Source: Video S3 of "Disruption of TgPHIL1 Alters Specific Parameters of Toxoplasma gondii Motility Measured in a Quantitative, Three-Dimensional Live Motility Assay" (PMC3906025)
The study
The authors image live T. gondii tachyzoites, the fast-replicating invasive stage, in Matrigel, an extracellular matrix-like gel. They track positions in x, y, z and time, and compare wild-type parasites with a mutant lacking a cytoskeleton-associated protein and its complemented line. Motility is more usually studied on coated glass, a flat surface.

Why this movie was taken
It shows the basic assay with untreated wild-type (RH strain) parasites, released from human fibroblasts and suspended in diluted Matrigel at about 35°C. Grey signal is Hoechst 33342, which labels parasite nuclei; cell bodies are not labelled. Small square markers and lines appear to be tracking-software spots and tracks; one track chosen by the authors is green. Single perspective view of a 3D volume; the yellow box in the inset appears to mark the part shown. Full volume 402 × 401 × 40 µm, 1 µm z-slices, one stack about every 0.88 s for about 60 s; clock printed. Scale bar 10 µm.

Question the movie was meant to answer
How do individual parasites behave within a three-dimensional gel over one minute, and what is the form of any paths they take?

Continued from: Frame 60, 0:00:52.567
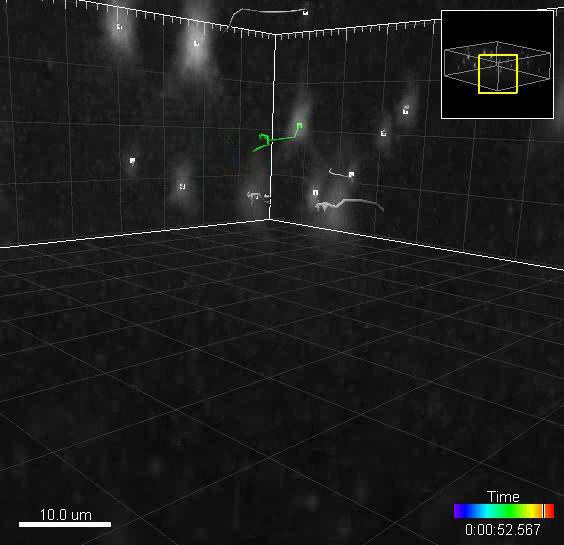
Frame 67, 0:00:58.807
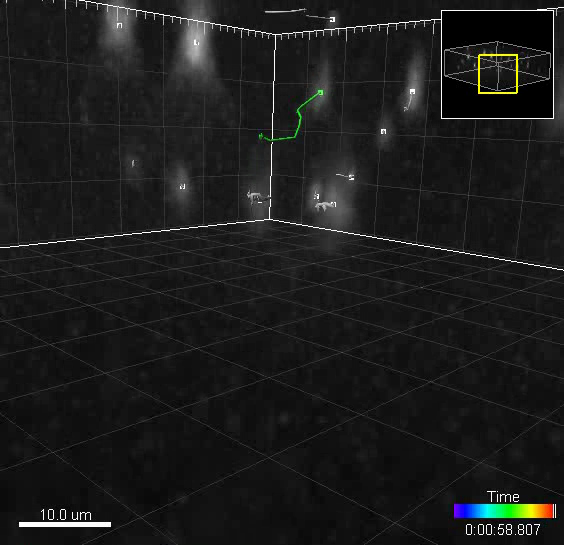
The chosen parasite gets through another turn, but a shallower one. It slows from about 1 µm/s to near rest as its path hooks back slightly, then runs about 2.4 µm at up to 1.7 µm/s and slows again, its Hoechst signal following. Slow climb, crest and run still come in order, about 6–7 s after the last run. The new run heads up rather than down, however, so the turn is opened out. Its helix axis has probably tilted, or advance per rotation has grown; coupling thus fixes the sequence better than the exact shape.

The upper parasite restarts after about 3 s, gaining roughly 3 µm at up to 1.3 µm/s, then slows. The glider that left the early stalled pair first, at rest on the far side of the chosen cell for about 25 s, moves again: it rises about 2 µm over several intervals, its nucleus following, so this is probably gliding rather than z-error. Even a long rest is thus reversible. Stationary neighbours exclude drift. The helical glider gains less than 1 µm after its slow restart, so it has nearly stopped again.

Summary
*Toxoplasma* tachyzoites glide through the gel by themselves. In other work, myosin A pulls actin-linked adhesins rearward over a cell with a twisted cortex, and cells in 3D gels pass through a ring of attachment fixed in the matrix about once per body length (PMC9839348). Here only Hoechst-labelled nuclei report where the cells go. The chosen parasite was already moving by 0.9 s. It ran about 18 µm one way by about 14 s by the scale bar, turned back, and drew successive hooks with one rotational sense from about 18 to 40 s, roughly 5–7 s apart. Its nucleus and track shrank two- to threefold over the minute, so it was also receding into the gel. It stalled for about 10 s, restarted by 52.6 s, and made a shallower turn by 58.8 s. A second parasite came in from outside the view, traced crest, trough and crest between about 26 and 37 s, stopped by about 46 s, then crept back about 1.4 µm after 50 s. Others moved in short bouts, one resuming after about 25 s of rest, and several stayed nearly still throughout. Neighbours started and stopped independently, which argues against gel flow and suggests control within each cell, probably through calcium signalling, adhesive grip or motor drive.

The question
The movie answers it partly. It clearly shows that parasites behave differently within one gel: some rest, others glide in bouts at roughly 1–3 µm/s, and gliders can pause and restart. Apparent bursts of 4–5 µm/s come from cells drawn large, near the viewer, where the scale bar overstates distance, so they need not exceed the roughly 3 µm/s known from other work. The longest paths are irregular corkscrews, not the flat circles seen on glass. The frame at 28.4 s shows the chosen cell's repeated hooks, and the frame at 40.1 s shows the second cell's wave; 46.3–52.6 s shows stall and restart. A true helix remains an inference: there is one perspective view, depth shows only as shrinking nuclei and tracks, each turn has few time points, and only two cells complete a repeat. Left-handedness follows if the chosen cell recedes while turning counter-clockwise, as both cues suggest, but rests on one cell.

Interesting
1. After its stall, the chosen parasite resumed the pause–run–upturn sequence with the same rotational sense. The cell may hold its orientation while stopped, perhaps because its attachment to the gel persists. Confidence is low to moderate, from one event. Labelling the apical end or one side of the cell would show whether it spins while stalled.

2. Its overall heading reversed near 14–18 s, though the form of turning persisted. Steering may be separable from the rotation–advance coupling, or the gel may have deflected it. Confidence is low, because it passed close to a neighbour and the tracks could have been confused. Sparse cytoplasmic labelling, faster stacks and fluorescent gel fibres would test this.

3. The pause recurred at one phase of each turn. It may be a cycle of grip and advance at an attachment ring, or motion along the line of sight. Confidence is low, because the body is unlabelled. Imaging body outline with the nucleus would show whether a constriction passes along the cell once per hook. Apparent halts beside neighbours are weaker evidence for contact: the second parasite's nucleus looked nearly twice as broad as its neighbour's, so those two probably overlapped only in projection.

